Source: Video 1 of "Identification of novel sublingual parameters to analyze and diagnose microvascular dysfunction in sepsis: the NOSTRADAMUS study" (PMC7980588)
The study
The authors film small blood vessels under the tongue of sepsis patients and healthy volunteers with a handheld camera, and use software (GlycoCheck) to measure vessel density, red blood cell velocity and how far red cells spread towards the vessel wall, in vessels 4 to 25 µm wide.

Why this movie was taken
It illustrates the method in a healthy person, with and without automatic vessel detection and quality check. Sidestream dark field imaging, no dye: green light (540 nm) detects haemoglobin in passing red cells, so vessels containing red cells look dark. One greyscale field with black side borders; the first frame is plain, the last has the software overlay. Green lines mark valid vascular segments (each 10 µm long), yellow lines discarded ones; the red lines are not explained. The camera records 23 frames per second in clips of about 2 s; the file may repeat or slow frames. No clock or scale bar.

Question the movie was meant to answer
What do the vessels and their red cell flow look like in a healthy person, and which segments does the software accept or reject?

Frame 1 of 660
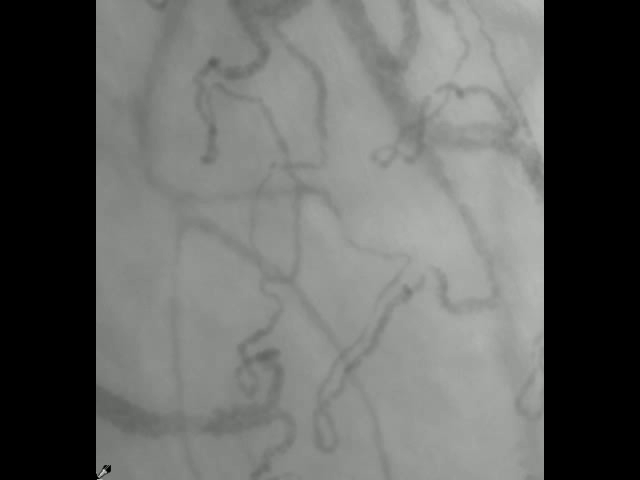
The mucosa under this healthy volunteer's tongue is fed by a branching microcirculation: arterioles deliver blood to capillaries barely wider than a red cell, where oxygen leaves, and venules collect it. Only haemoglobin makes the contrast here, so each dark line is a column of red cells; the endothelium, the plasma and the glycocalyx, the sugar-rich layer lining the wall, are unseen. A thick glycocalyx normally holds red cells away from the endothelium. In sepsis, other work shows it is shed, letting cells stray closer to the wall, while some capillaries lose flow. The software therefore measures vessel density, red cell velocity and the spread of the column toward the wall.

At this moment red cells fill a dense network. Broad, soft-edged trunks, probably venules lying somewhat deeper, connect or overlap with thin capillaries, several of them twisted or folded into hairpin loops whose two limbs run side by side, as in the lower centre. Most columns look continuous, which fits good filling, but one still frame cannot show speed or direction. In the close-up, the column fades between the loop's upper end and the neighbouring hooked vessel; a plasma gap or a vessel dipping out of focus could explain this. No segments have yet been marked.

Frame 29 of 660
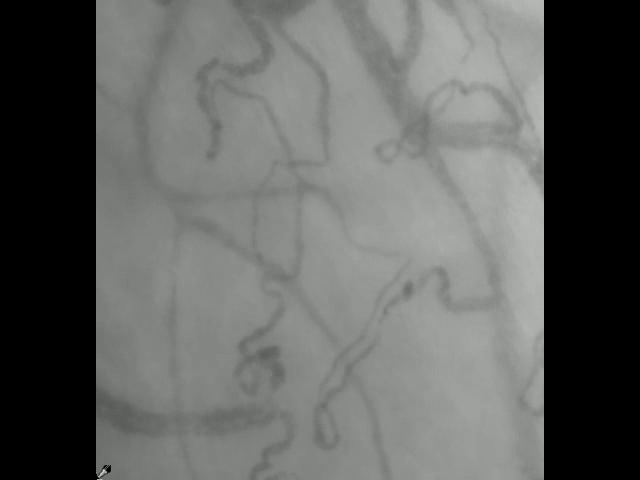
Red cells are moving through the capillaries in trains separated by short plasma gaps, and the gaps show which way blood flows. A gap travels up the thin capillary from near the central junction (frames 11–13), enters the twisted vessel, passes its dark upper bend (15–17) and leaves along the thicker curve toward the broad vessel above (19). Another empties the hairpin's narrow limb at frame 23, sits lower in it at 25, and by 29 has reached the broader limb, now a faint, beaded line below its dark knot. A third runs from the junction round the coil, ending in the limb above the broad vessel beneath. The thin limbs are therefore the feeders.

Cells are densest just upstream of each gap. In other capillaries, a white cell slower than the red cells causes this pattern (PMC5871877), so some gaps may hold an unseen white cell rather than plasma alone.

The pale break beyond the knot fills early, so it too was probably a passing gap. The knot persists as cells pass and is probably a bend seen end-on. The broad trunks stay filled, as expected where many cells travel side by side. A thinned column need not mean a constricted vessel, because the wall is unseen.

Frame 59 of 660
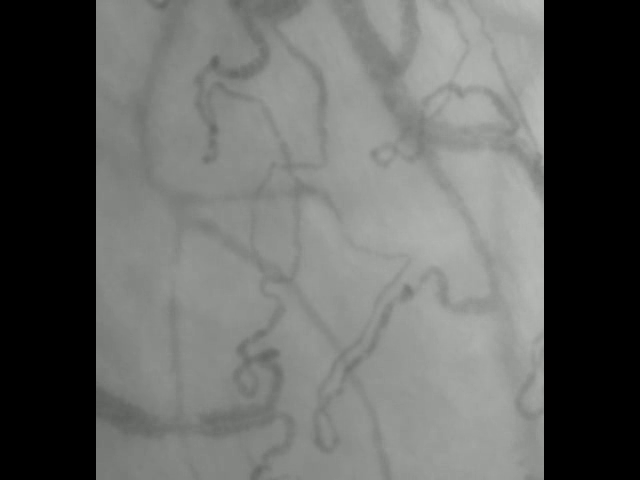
The recording jumps between frames 31 and 33: every vessel changes filling at once, the tissue brightens and shifts by a few micrometres, and by frames 57–59 the network matches its state at the very start. The short clip is therefore probably being replayed. The hairpin's broad limb and the coil's lower limb look refilled across this step, but that says nothing about flow there.

Within the new pass, red cells do flow through the coil. A plasma gap appears in its feeder beside the junction by frame 37, moves down that limb and round the coil, and reaches the limb above the broad vessel by about frame 47, with cells closing in behind it. The broad vessel beneath is thus probably a collecting venule.

Just before the jump, the twisted vessel's upper curve is beaded because a gap is crossing it; afterwards it is a thick, continuous column. The thin capillary at upper right, which had faded above the arched loop, traces down to it again, so it was probably just short of cells. The lower-left trunk keeps a paler stretch, and the horizontal trunk intermittently shows a pale lengthwise streak. That may be plasma between streams from joining vessels, although two overlapping vessels could look similar.

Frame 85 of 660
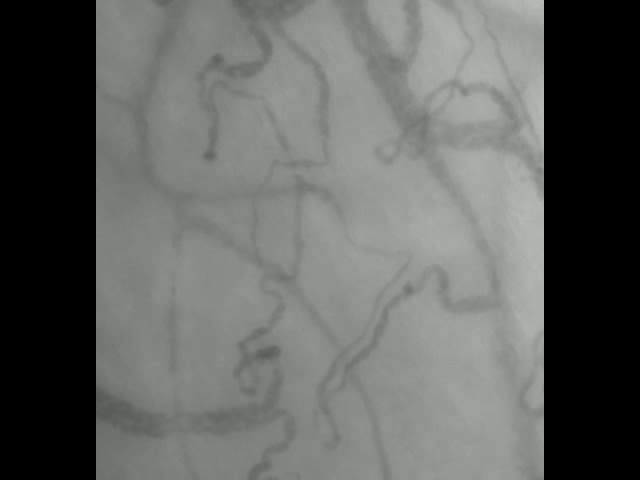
Red cells move through neighbouring capillaries in separate trains, and no jump interrupts them in this interval. A plasma gap passes from the thin feeding capillary into the twisted vessel (frames 67–71), crosses its dark upper bend (73) and leaves along the upper curve (75). A second gap leaves the junction at about frame 75 and rounds the coil, so the coil ends with a pale gap between its dark bend and the broad vessel. A third runs down the hairpin's narrow limb (81) and reaches the lower bend (83), so one side of the bend is pale while the other stays dark. The directions are those seen before: thin limb first, thicker limb second.

The long thin capillary at left has emptied near the broad vessel. These neighbours empty at different moments, which fits uneven sharing of cells at branch points better than one change in inflow to the whole region.

The break beyond the hairpin's knot fills, partly opens and closes again. In the twisted vessel, one limb ends in a dark tip while the neighbouring limb has faded as another gap enters. The tip is probably where the vessel turns, rather than a true end.

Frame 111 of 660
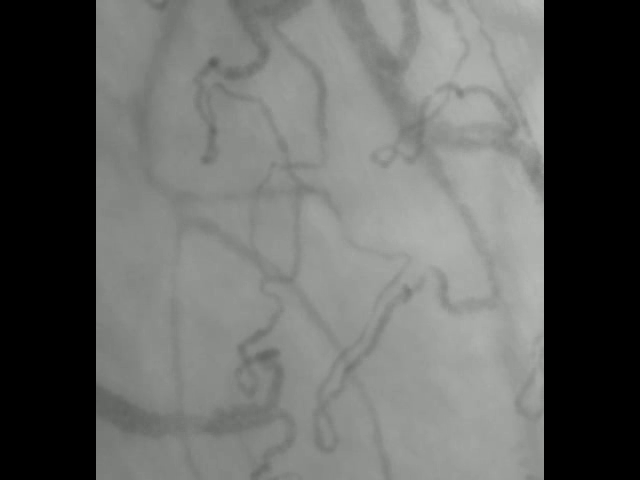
The same clip probably restarts between frames 87 and 89, after a brief freeze, because every vessel changes filling and shifts at once, as it did between frames 31 and 33, 56 frames earlier. The hairpin's lower bend, the coil's lower limb and the long capillary at left look refilled across this step, but the join, not flow, restores them.

After it, red cells again travel through the coil from the junction. The feeder loses its cells beside the junction (frame 93), the gap moves down that limb (95), round the coil (97) and on to the limb above the broad vessel (103), while the feeder refills behind it. This repeats the earlier passage. Such refilling within a pass shows that the coil stays open while carrying mainly plasma.

The hairpin's broad limb breaks into short clumps twice, and the gap beyond its knot, filled for most of the interval, reopens at the end, where the network again matches the first frame. The thin capillary feeding the twisted vessel traces to the junction above the hairpin, though it could simply cross there at another depth. Both limbs of that twisted vessel converge above the dark tip, so the tip may be a tight hairpin bend. No segments are marked yet.

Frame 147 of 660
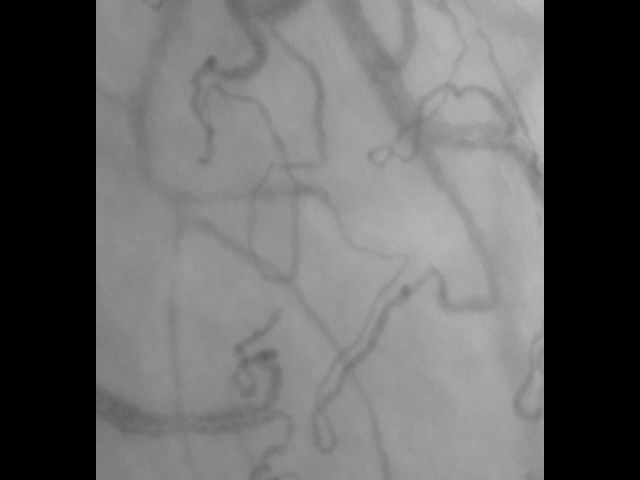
Red cells carry a readable plasma gap right round the hairpin. After the narrow limb empties below a short, sharply ended clump near its upper bend (frame 135), the gap lies lower in that limb (137), at the lower bend (139) and in the broad limb (141), and ends just below the knot (143). It is one travelling gap, so flow runs down the narrow limb and back up the broad one. The thin capillary at the upper bend is the feeder and the hooked vessel the drain.

Around the same time a gap passes up the thin capillary feeding the twisted vessel, and another leaves the junction and rounds the coil, each keeping its own timing.

Between frames 143 and 145 the clip restarts, 56 frames after the previous join, so both hairpin limbs being full at the end is not a refilling. Soon after, the coil's feeding stretch empties beside the junction although the coil stays filled: a new gap is arriving while the coil still holds the earlier train. The break beyond the knot stays closed through most of the interval.

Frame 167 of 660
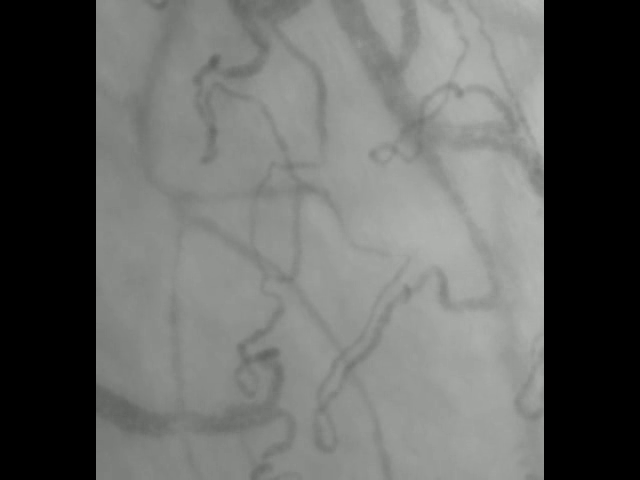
Red cells move through the coil in a readable direction: from the junction, down the upper limb, round the coil and into the broad vessel beneath. The gap beside the junction (frame 147) moves down the feeder as a short hook of cells enters behind it and the earlier train's tail draws back toward the coil (149–151). It does not close in place: it crosses the coil (153) and appears more slowly in the wider limb above the broad vessel (about 157–159), after which one continuous column remains. The broad vessel is therefore probably a collecting venule. Blood slows where the vessel widens, as expected if the same flow passes through.

At the hairpin, the knot breaks up late and becomes paler, further weakening the idea of a stuck cell; a bend seen end-on would also lighten as fewer cells pass. The twisted vessel's column parts briefly beside its upper dark bend. In the horizontal trunk, the pale streak shrinks and returns in patches, which fits plasma or sparser cells moving between streams better than two fixed overlapping vessels.

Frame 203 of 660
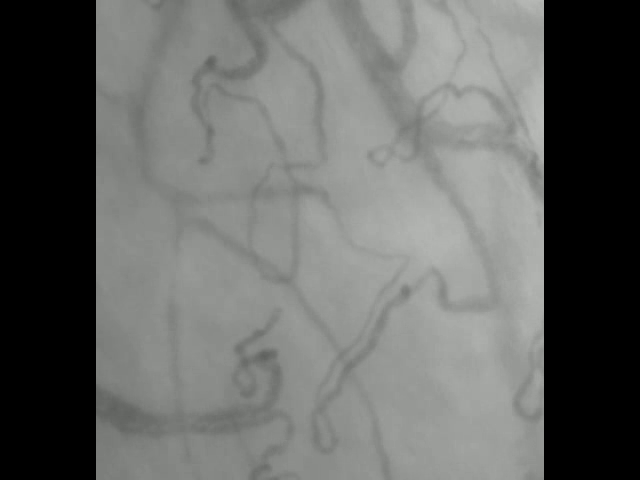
Red cells pass through the hairpin in the same order as before: a plasma gap runs down the narrow limb (frames 191–193), round the loop and up the broad limb to just below the knot (195–199). This confirms the thin capillary as feeder and the hooked vessel as drain. Gaps also travel up the capillary feeding the twisted vessel and out along its thicker curve (179–187), and from the junction round the coil.

A neighbour behaves very differently. In the longer capillary rising above the central junction, a pale stretch only creeps away from the junction, at roughly a seventh of the speed of the hairpin's gap. Capillaries a few tens of micrometres apart thus carry blood at very unequal speeds, probably because their resistances and driving pressures differ.

Between frames 199 and 201 the clip restarts, again 56 frames after the previous join, so the hairpin limbs filling at the end is not physiological. Each pass repeats the same images. I therefore cannot treat the recurring gaps as independent evidence of sustained flow or of a rhythm.

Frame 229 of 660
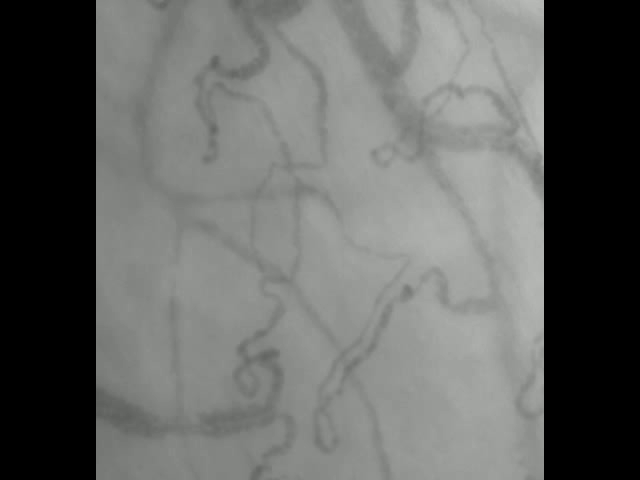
Red cells again pass through the coil from the junction: a short hook of cells enters the feeder, the plasma gap ahead of it moves down that limb, round the coil and out toward the broad vessel, and the feeder then stays continuous. These are the same recorded images as the earlier passage, so they add no independent support for the flow direction.

At the hairpin's draining side, the knot first loosens into a paler, irregular cluster, then darkens again. A bend seen end-on would darken and lighten like this as cells pass, so a stuck cell still looks unlikely. The twisted vessel's upper curve becomes patchy, with cells in small clumps, and then thickens again. In the long capillary above the central junction, a pale stretch keeps creeping away from the junction, far more slowly than the coil's gap.

The lower-left trunk's column pales and narrows along one stretch. Probably fewer cells fill its width there; the unseen wall need not have constricted. No segments are marked yet.

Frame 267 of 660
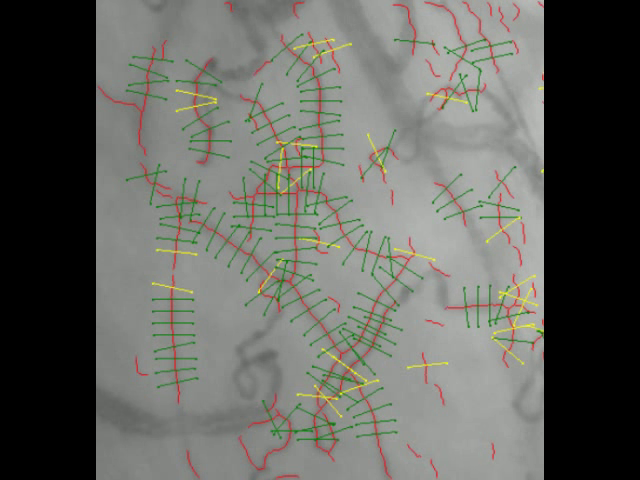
The red cells stop moving in every vessel at once from about frame 230. This is a paused image: real stasis would hardly freeze all cells simultaneously. When the overlay appears near frame 266, the image beneath also changes, to the clip's opening frame, so the marked filling is that of a different moment.

The unexplained lines mostly follow columns of cells, so they are probably detected centrelines, with segments marked across them. Accepted segments outweigh discarded ones roughly four to one. They crowd along both hairpin limbs, the hairpin's feeder and the capillaries around the central junction. In the long left capillary, two segments are discarded around its pale, cell-poor stretch, while the dark column below is accepted. Others are discarded near crossings, and where the hairpin's drain meets the bright, blurred right margin. In other work this software judges segments by contrast in the first frame (PMC8761653), which fits. Rejection therefore need not mean a diseased vessel.

The broadest trunks, with columns of roughly 20–25 µm, go largely unmarked, probably because they lie close to the 25 µm limit. The coil and hooked vessel, only about 8–12 µm wide, are also mostly missed, perhaps because they bend sharply, so the valid segments undercount the visible network.

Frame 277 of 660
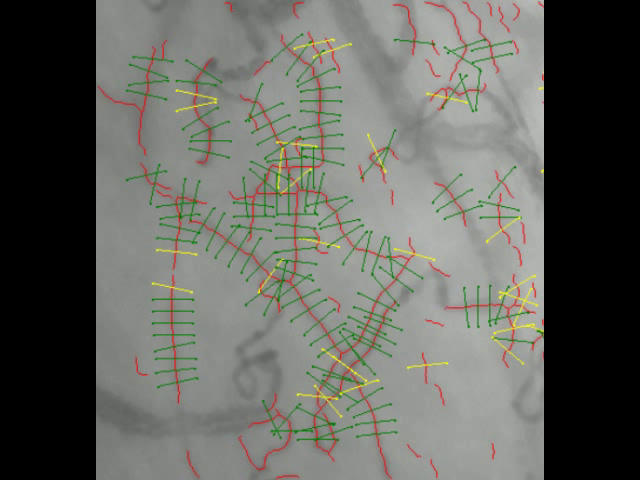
The red cells have not moved: every column, including the coil and the broad trunks, keeps the same filling, and the accepted and discarded segments are unchanged. The image is therefore still paused, and this stillness says nothing about the person's flow.

The held frame does show how detection depends on red cell filling. The thin capillary feeding the twisted vessel keeps a faint column in its upper stretch, a part that earlier lost and regained its cells, yet the detected line starts only further down, where valid segments follow. That stretch probably holds too few cells at this instant to be traced, although the vessel itself continues. A map drawn from one moment would thus miss capillaries carrying mostly plasma, so density measured this way reflects red cell filling as well as anatomy.

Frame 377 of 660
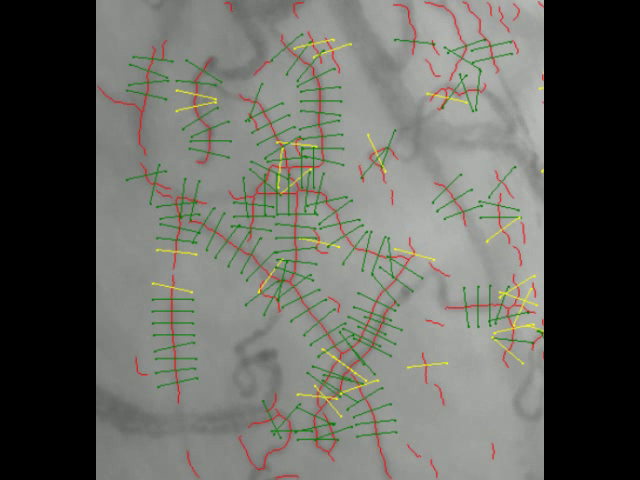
The red cells stay still for almost the whole interval: the columns around the hairpin's knot keep the same filling and every accepted or discarded segment stays in place. The image remains paused, so this long stillness is not stasis. Only in the last frames does playback resume, when cells in the coil's feeder begin to thin below the junction.

The held frame does refine how the software reads the hairpin's drain. The column passes from the knot through a fainter stretch, arches into the dark hooked limb and continues as a straight horizontal vessel. Only that straight part carries a detected line with valid segments, which fits my guess that sharp bends are missed, although the unmarked limb is also blurred. The faint loop near the right edge is likewise unmarked.

Conversely, several short detected lines lie in tissue with no clear red cell column. Most carry no segment, and one below the hooked vessel carries only a discarded one, so the quality check probably removes some false detections.

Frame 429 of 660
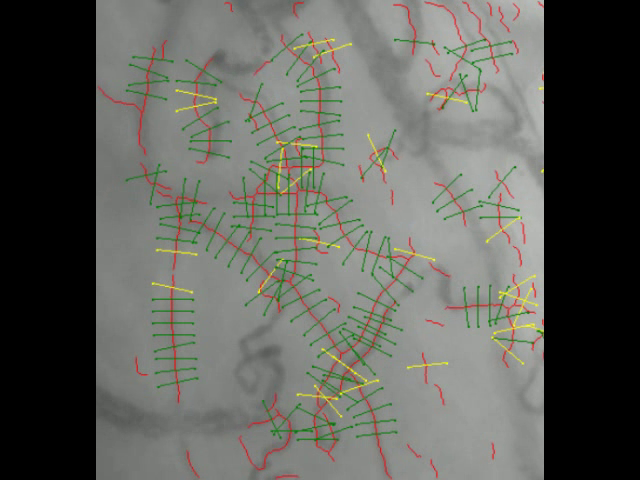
Red cells are moving throughout this interval, one uninterrupted pass of the clip. A plasma gap runs from the junction down the coil's feeder, round the coil and toward the broad vessel, as before. Taking each pass as about 2 s and the segments as 10 µm apart, the fastest gaps in the feeders travel at roughly 1 mm/s, but these timings are assumed. Later, gaps cross the twisted vessel: its upper curve, a thick column before, becomes patchy and parts from its dark bend by the end, and the hairpin's knot shrinks to a small clump.

The detected lines and segments do not follow the cells: every acceptance and rejection stays fixed from the paused moment while filling changes underneath.

The whole view slowly dims, so the apparent darkening of the hooked vessel matches its surroundings and does not show more cells. The loop at the right edge lies at the limit of the view, so its fading is not reliable either. Several columns, including the capillary rising above the central junction, now lie just beside their detected lines. Neighbouring vessels shift together, by about 4 µm, so the tissue or handheld camera moved; the vessels themselves did not rearrange.

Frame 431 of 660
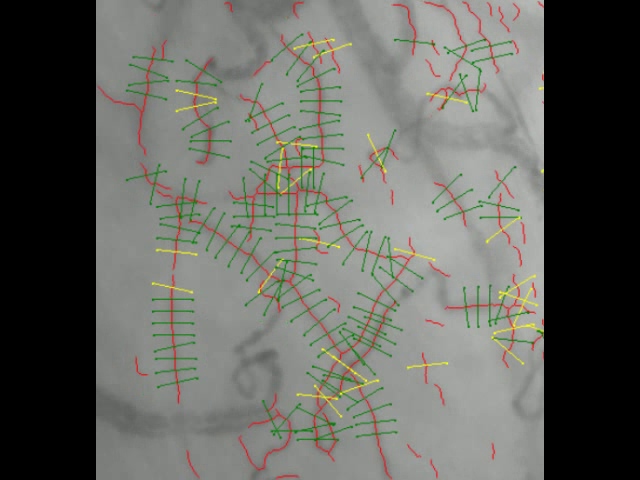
The clip restarts between frames 429 and 431, so red cell filling changes everywhere at once. The twisted vessel's patchy curve becomes a continuous column, the hairpin's knot enlarges, and the coil, hairpin and trunks all shift back together. The capillary above the central junction lies under its detected line again. The fixed overlay had therefore lost its target through motion, not because vessels changed course.

The tissue also brightens by about a twentieth. The hooked vessel looks paler only because its surroundings brighten with it, so this does not mean it lost cells. The small loop skirting the trunk's junction becomes slightly sharper. In the horizontal trunk a pale patch begins to open within the column, as at the clip's start, probably plasma or sparser cells between streams.

The joins before the pause looked the same. I therefore cannot read flow speed or direction across this step.

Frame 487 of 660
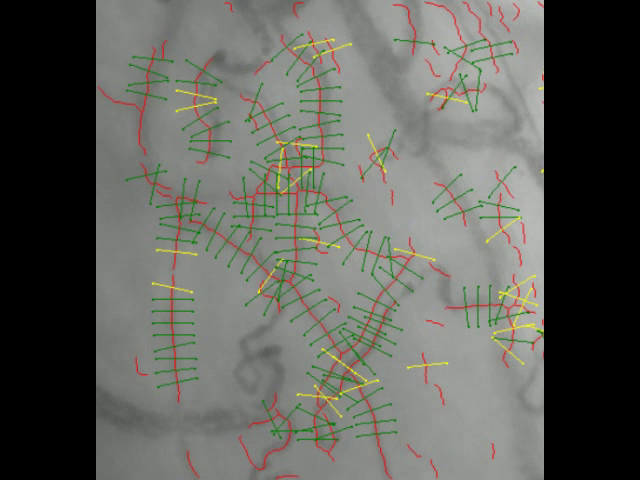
Red cells pass twice through the coil during this uninterrupted pass. A plasma gap moves down the feeder (frames 433–437), crosses the coil (439) and reaches the wider limb above the broad vessel (445); a second does the same between about 475 and 487. The coil thus looks well filled most of the time although trains and gaps run through it, always from the junction toward the broad vessel. These are replayed images, so they confirm the direction but not a sustained rhythm.

By the end the network looks as it did just before the step at frame 431: the twisted vessel's upper curve is patchy and beaded and the hairpin's knot has shrunk to a small clump. The whole view has again dimmed, so the darker hooked vessel need not hold more cells, and the loop at the right edge has drifted toward the limit of the view.

Several columns, including the capillary above the central junction, again lie beside their detected lines, because the tissue or camera has shifted relative to the fixed overlay. The segments therefore still report filling at the paused moment; a misaligned segment here says nothing about whether its vessel is now perfused.

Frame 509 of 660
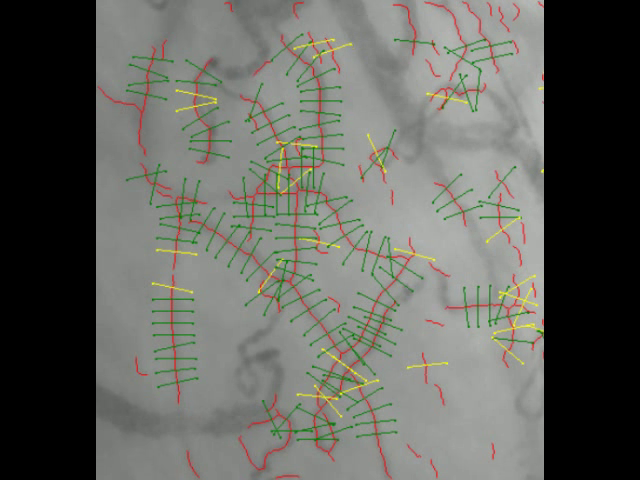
The clip restarts between frames 487 and 489, 58 frames after the previous join, so filling again changes everywhere at once. The tissue brightens, neighbouring columns shift together, and the capillary above the central junction lies under its detected line again. The hooked vessel pales only in step with its brighter surroundings, and the loop at the right edge stands out because it moves further into view. None of this says anything about flow.

After the step, red cells move gradually. The coil again carries its plasma gap from the junction round to the limb above the broad vessel. The twisted vessel's upper curve is a thick column again, while cells thin out in patches along the trunk descending from the junction. That probably reflects uneven numbers of cells across an open vessel, since its path is unchanged. The accepted and discarded segments still describe only the paused moment.

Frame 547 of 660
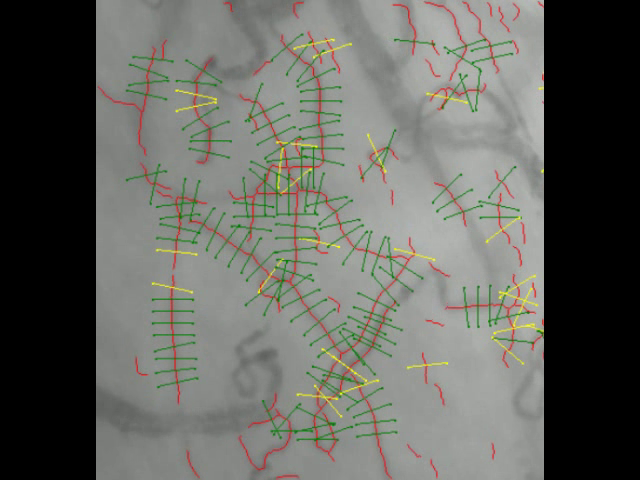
Red cells complete most of a pass before the clip restarts between frames 541 and 543. Until then the horizontal trunk's column varies, with small pale patches that nearly vanish toward the end of the pass. Soon after the restart a pale lengthwise streak opens in it and is clear by frame 547, leaving a dark stream on each side. Plasma, or more thinly spread cells, probably runs between streams that have not fully mixed, since the trunk's path is unchanged. The streak belongs to the clip's opening moments, so it is not a late development.

The trunk descending from the junction, patchy before, now looks darker and continuous, and the small loop skirting the trunk's junction is sharper; both changes come with the join. The coil stays filled while its feeder empties beside the junction, where a new plasma gap is entering, as at the start of earlier passes. The segments remain fixed.

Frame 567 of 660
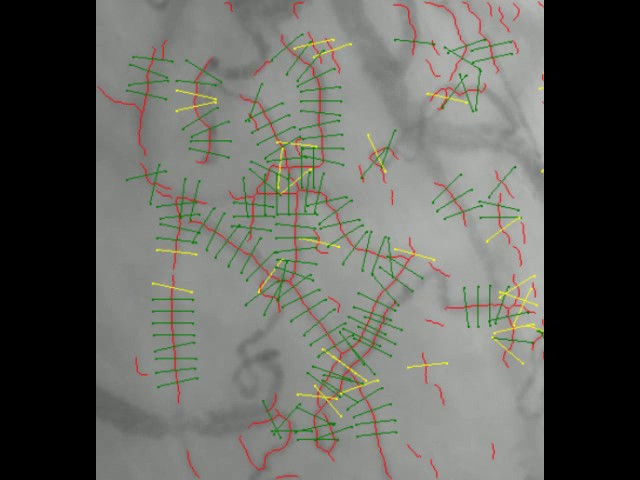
Red cells move through the coil again: a short hook of cells enters the feeder from the junction, the plasma gap ahead of it travels down that limb and round the coil toward the broad vessel beneath, and the column then stays continuous. This is the same recorded passage as before, so it supports the direction already read but adds no new evidence.

In the horizontal trunk, the pale streak fades within a few frames and faint patches return, so cells and plasma shift across its width while the vessel stays open. The twisted vessel's upper curve stays a thick column, briefly patchy where cells are more loosely spaced beside its dark bend.

Several vessels shift together away from the fixed overlay, so the segments do not report this new filling. The loop at the right edge moves toward the limit of the view, so its fading is not evidence of lost cells.

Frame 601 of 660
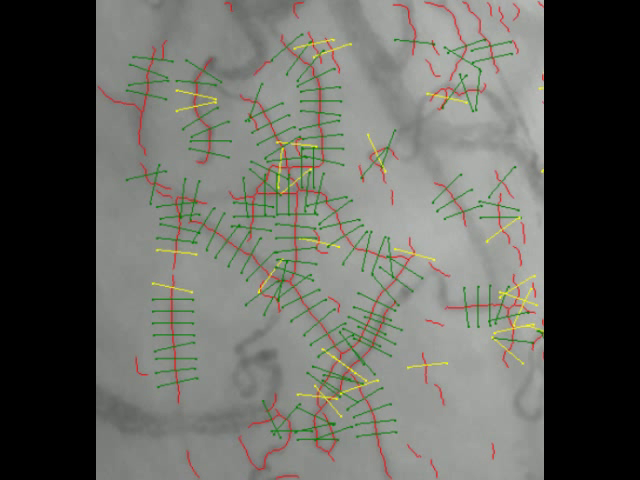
Red cells pass through the twisted vessel in a clear sequence before the clip restarts between frames 597 and 599. Its upper curve is a thick column at first. A plasma gap then comes up the thin feeding capillary (frame 577), parts the column beside the dark upper bend (581) and moves up the curve toward the broad vessel above (583–585). The curve refills behind it, a second gap follows, and the column is broken again by 597. Blood thus enters by the thin limb and leaves by the thicker one.

At the join the curve becomes continuous, the tissue brightens, the view shifts back and the small loop skirting the trunk's junction sharpens. The hooked vessel pales only with its surroundings. Distant vessels changing together match the earlier joins, so flow cannot be read across this step.

In the horizontal trunk, faint pale streaks again run between darker streams after the join, probably plasma or sparser cells in an open vessel. The accepted and discarded segments are unchanged and still describe only the paused moment.

